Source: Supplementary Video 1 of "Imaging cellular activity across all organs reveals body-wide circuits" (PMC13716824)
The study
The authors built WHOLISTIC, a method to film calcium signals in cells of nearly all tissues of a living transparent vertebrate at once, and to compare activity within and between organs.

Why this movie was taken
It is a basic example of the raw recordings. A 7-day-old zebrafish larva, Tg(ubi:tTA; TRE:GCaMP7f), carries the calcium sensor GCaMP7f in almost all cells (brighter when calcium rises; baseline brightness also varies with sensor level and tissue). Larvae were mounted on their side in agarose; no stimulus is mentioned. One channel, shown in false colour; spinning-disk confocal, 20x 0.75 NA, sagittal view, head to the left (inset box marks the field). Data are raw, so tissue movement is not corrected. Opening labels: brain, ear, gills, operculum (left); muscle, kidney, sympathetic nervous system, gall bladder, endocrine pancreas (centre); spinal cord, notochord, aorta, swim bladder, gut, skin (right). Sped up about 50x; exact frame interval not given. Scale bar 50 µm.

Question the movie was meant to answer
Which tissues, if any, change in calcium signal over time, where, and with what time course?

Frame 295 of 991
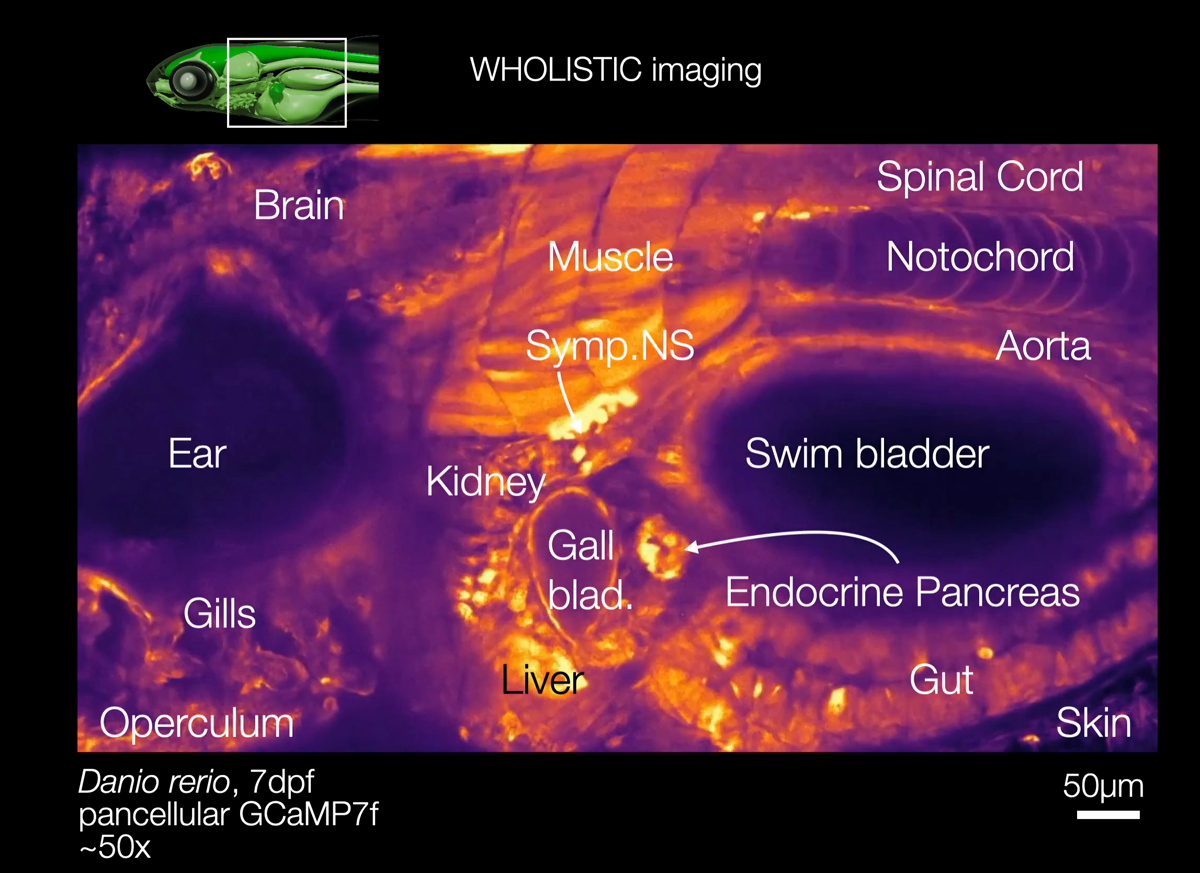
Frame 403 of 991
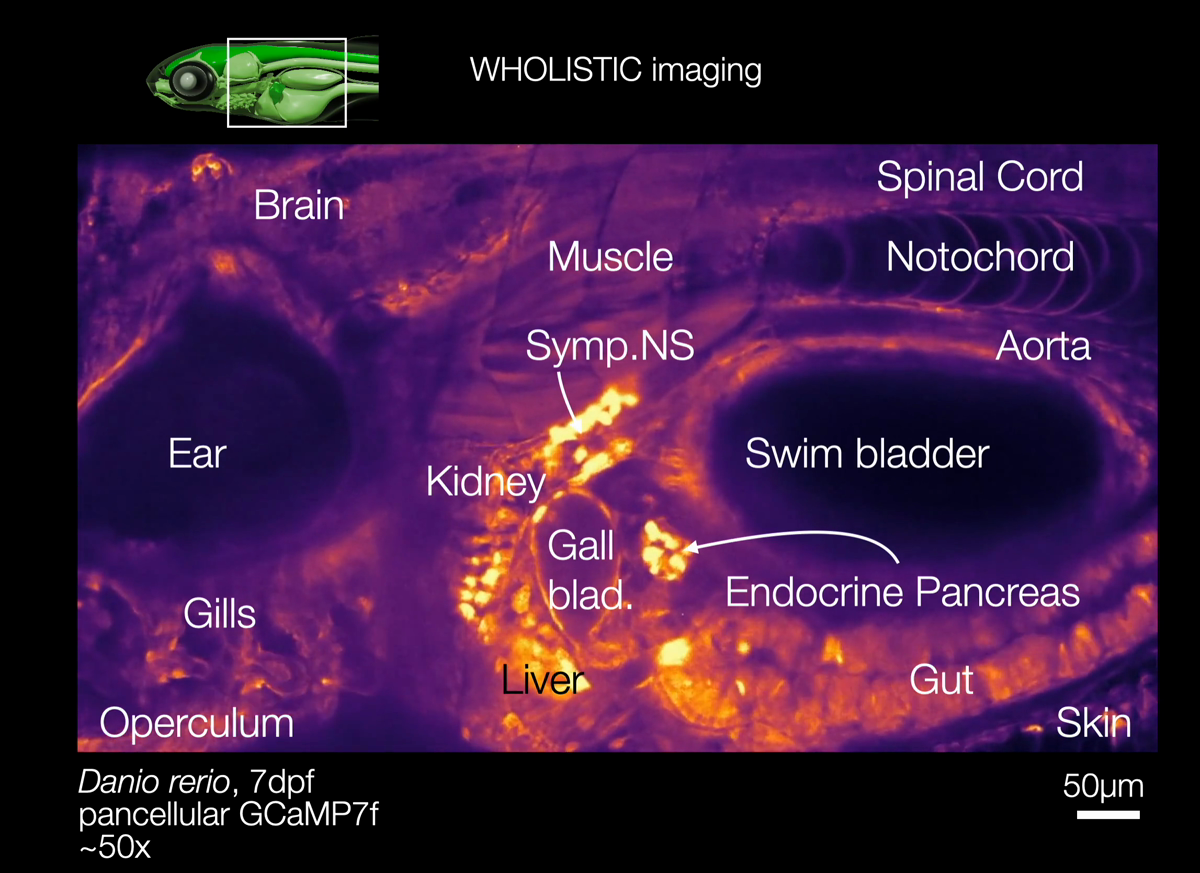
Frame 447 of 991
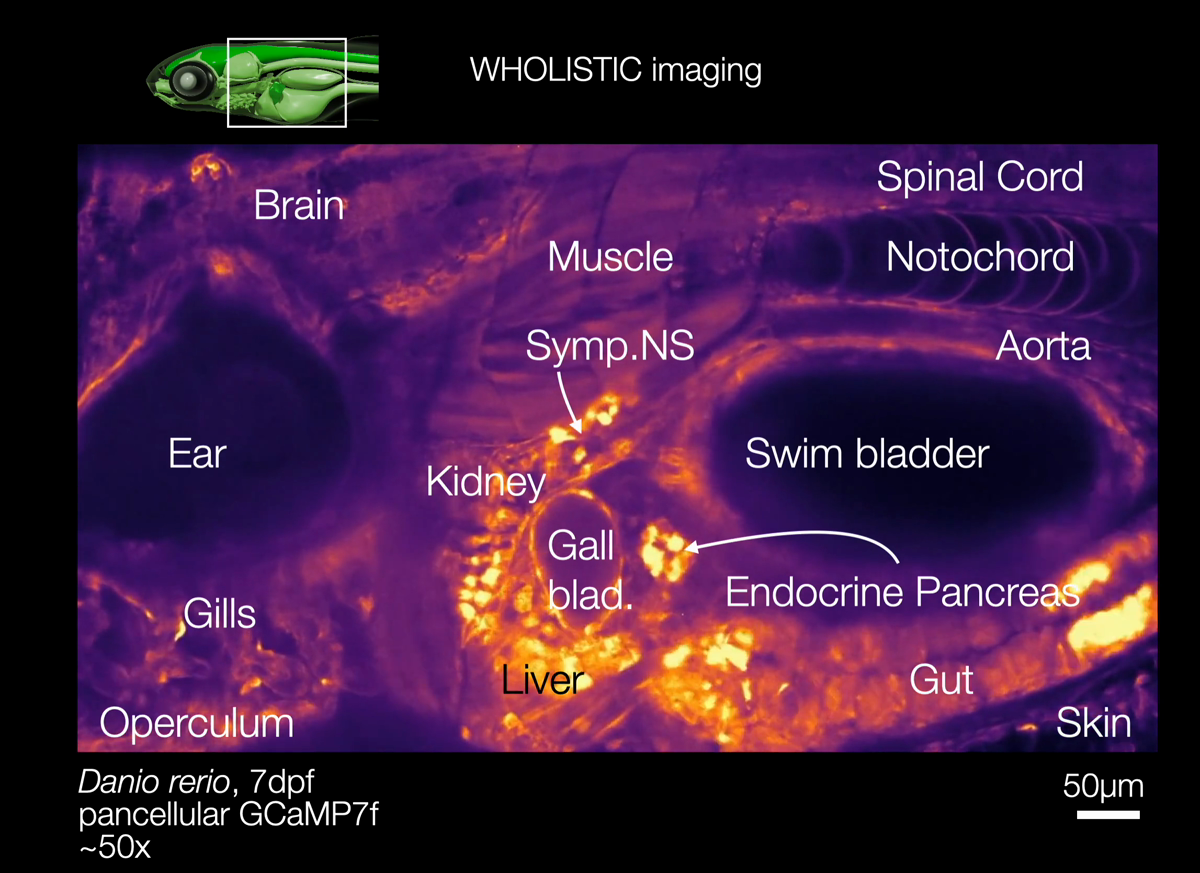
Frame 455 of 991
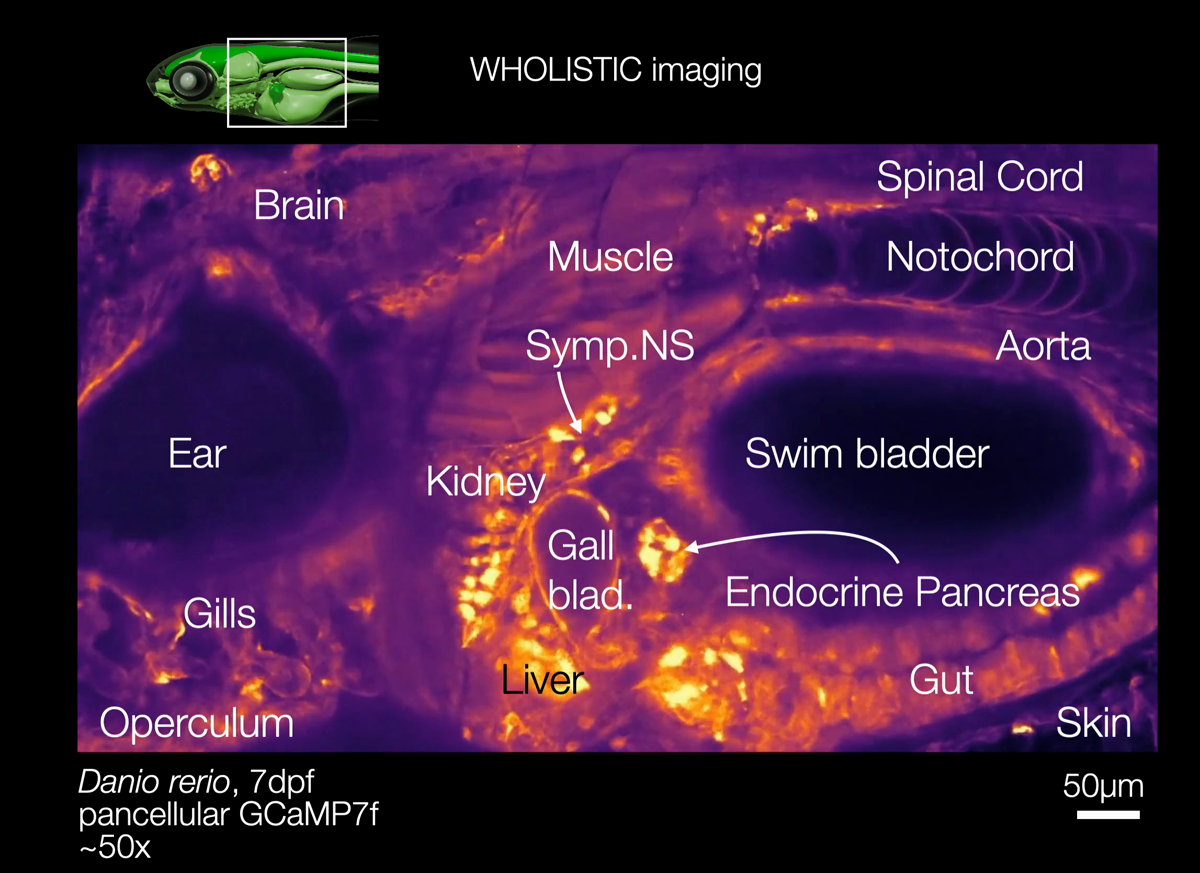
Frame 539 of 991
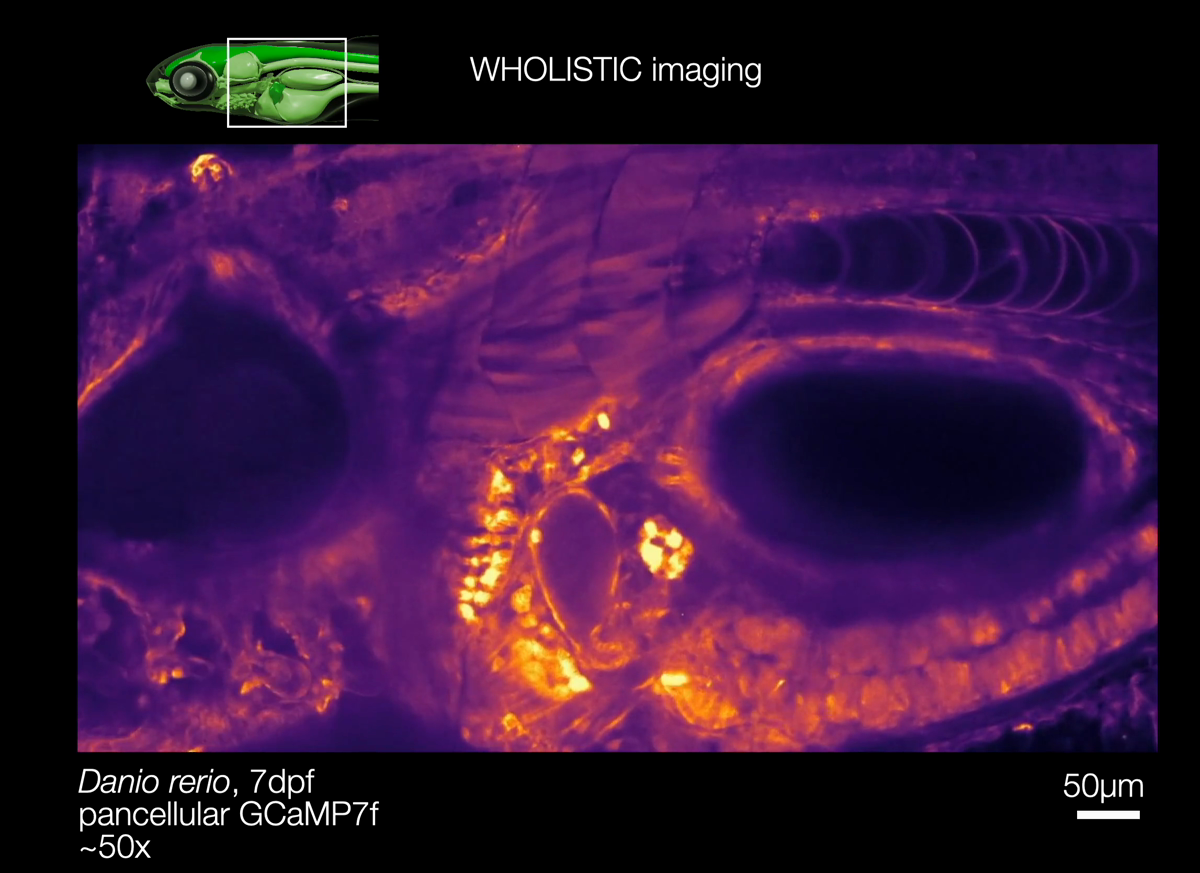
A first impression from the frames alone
Sympathetic response follows movement with a variable delay: immediate after strong bursts, about nine recorded images after two weak ones, then sustained. Seen: the row brightens with the strong burst at 295 and stays bright through about 403. After the weak bouts near 451 and 543 it fills in only near 487-505 and 578, with muscle quiet. It does not fill in after 615 or 711, begins soon after 755, and stays bright from 835 to 991 while bursts recur. Established: calcium in sympathetic neurons follows their firing. Inference: a slow central arousal or sensory-feedback signal integrates effort, and its strength sets latency and duration. The similar delay after two weak bouts suggests an intermediate step such as a hormone, visceral feedback or a brainstem state, not a simple copy of the motor command. With only two such cases, independent slow drive that falls after a bout by chance remains possible.

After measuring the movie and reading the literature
Sympathetic neurons stay on after some movements
In one resting fish larva, a row of cells labelled as sympathetic neurons brightened after 5 of 7 selected movements and could stay bright long after the muscle went quiet, but tests do not firmly show that movement caused it, and the proposed delay after weak movements is clear only once.

Sympathetic neurons set vessel tone and organ activity, so whether they echo movement or hold a slower state matters. This is one fish and one recording: cause cannot be tested, cell identity rests on the authors' label, and the chance test that could be run is not robust.

I inverted the false colour, kept one frame per new image, and measured the labelled row, a cell cluster below it, and muscle. The slow events are real. After the burst at 295 the row held a plateau until about 371 and switched off place by place between 423 and 459, with muscle long at rest. Shifts stayed under about 2 pixels until about 900. Muscle glow contaminates bout images, and saturation hides plateau height.

The timing claim is half right. The row rose after 5 of 7 selected bouts. After 451 it kept fading, then rose sharply nine images later with muscle quiet. After 543 it climbed within two images and only peaked at nine: the reader matched an onset to a peak. After the strong bout at 755 the half-rise came three to four images late. The bout at 711, as large as that at 451, had no effect, nor did 615. The row fell after 795 and 803, and later bouts added little to a row already on. Small rises preceded the bouts at 295 and 755. Strength-coded latency is therefore unsupported.

Is the link to movement beyond chance? With hand-picked onsets, 5 of 5 came within nine images of a selected bout (P 0.006). One automatic rule gave 3 of 6 (P 0.22, isolated bouts); another, biased towards bouts, gave 5 of 6 (P 0.006). The lower cluster, less exposed to muscle glow, was mostly unassociated, and the early weak bouts alone give P 0.14. Association is likelier than not, no more.

From 755 bouts became frequent, the row stayed on, and gut and islet dimmed. A shared arousal or stress state fits, though focus or failing condition could contribute. The three other movies opened do not show these cells.

The source paper already calls the sympathetic ganglion 'tonic bistable' and shows sustained activation in hypoxia; its figure images could not be viewed. A related preprint finds oxygen-linked slow activity in these ganglia and delayed oxygen loss after swimming. Human sympathetic firing rises 15-30 s into voluntary effort. What remains new is a fragile timing relation in one fish. Many bouts in th-labelled fish, with muscle and oxygen recorded, would decide it.

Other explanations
1. Shared arousal or physiological stress drives both movement and sympathetic tone (about 45%; overlaps the explanation above). For: late in the movie bouts go from 5 in 118 images to 19 in 59, while the row stays on and gut and islet dim; small rises before 295 and 755. The source paper shows sustained ganglion activity in hypoxia. Against: no oxygen or flow measured here; the late dimming may be shift, focus or failing condition.
2. Independent slow sympathetic switching, bouts preceding by chance (about 35%; about 50% for the 487 event alone). For: no response to 615 or 711, falls after 795 and 803, row already on before 295, shift tests not robust. Against: 5 of 7 selected bouts followed by a rise.
3. Movement itself drives the state by central command or fast feedback (about 15%). For: immediate rise at 827, rise within two images after 543. Against: 711 fails, 755 lags.
4. Discrete delayed relay of about 30 s, hormone or visceral (about 5%). For: 487, near-synchronous, muscle quiet. Against: 1 of 7.
5. Motion, focus or muscle glow for the slow events: under 5%; certain on bout images themselves.
6. Slow calcium or sensor decay may lengthen the tails, but does not explain plateaus or late rises.

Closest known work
PMC13716824 (source, opened): the same labelled tissue; tonic bistable and hypoxia-sustained activity. Left over: its relation to spontaneous bouts, not found in the text read.
PMC13104814 (preprint, shares authors with the source lab, opened), nearest other paper: in th1 GCaMP6f larvae, sympathetic ganglia rise slowly in hypoxia and track brain oxygen negatively; hypoxia changes their swim-related fast signals little or not at all; swimming lowers brain oxygen with a multi-second lag. Differs: no spontaneous-bout latency or duration for the ganglia in the passages read.
PMC4865629 (opened): human muscle sympathetic activity rises 15-30 s after onset of sustained voluntary effort and ends within 15 s of stopping. Same: effort-linked, delayed. Differs: human, sustained contraction, no long after-state.
PMC10493276 (abstract passage opened): sympathetic systems are activated in parallel with locomotion; title reports V3 input to preganglionic neurons.
PMC9424289 (search abstract only): rat brainstem path driving locomotion and sympathetic cardiovascular responses.
What is left as new: only a single-fish, statistically fragile timing relation.

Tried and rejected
General nine-image delay: rejected, 1 of 7. Window of 7-11 images after four weaker bouts: row P 0.057, lower cluster P 0.029, but chosen after looking. My first P of 0.006 used hand-picked onsets; two automatic rules disagree, so I lowered the claim. Islet against row before 751: r -0.63 at zero lag, islet against lower cluster -0.84 with islet leading by 6 images, few slow cycles, not claimed. Drift, focus and glow as a full explanation of the slow events: rejected.

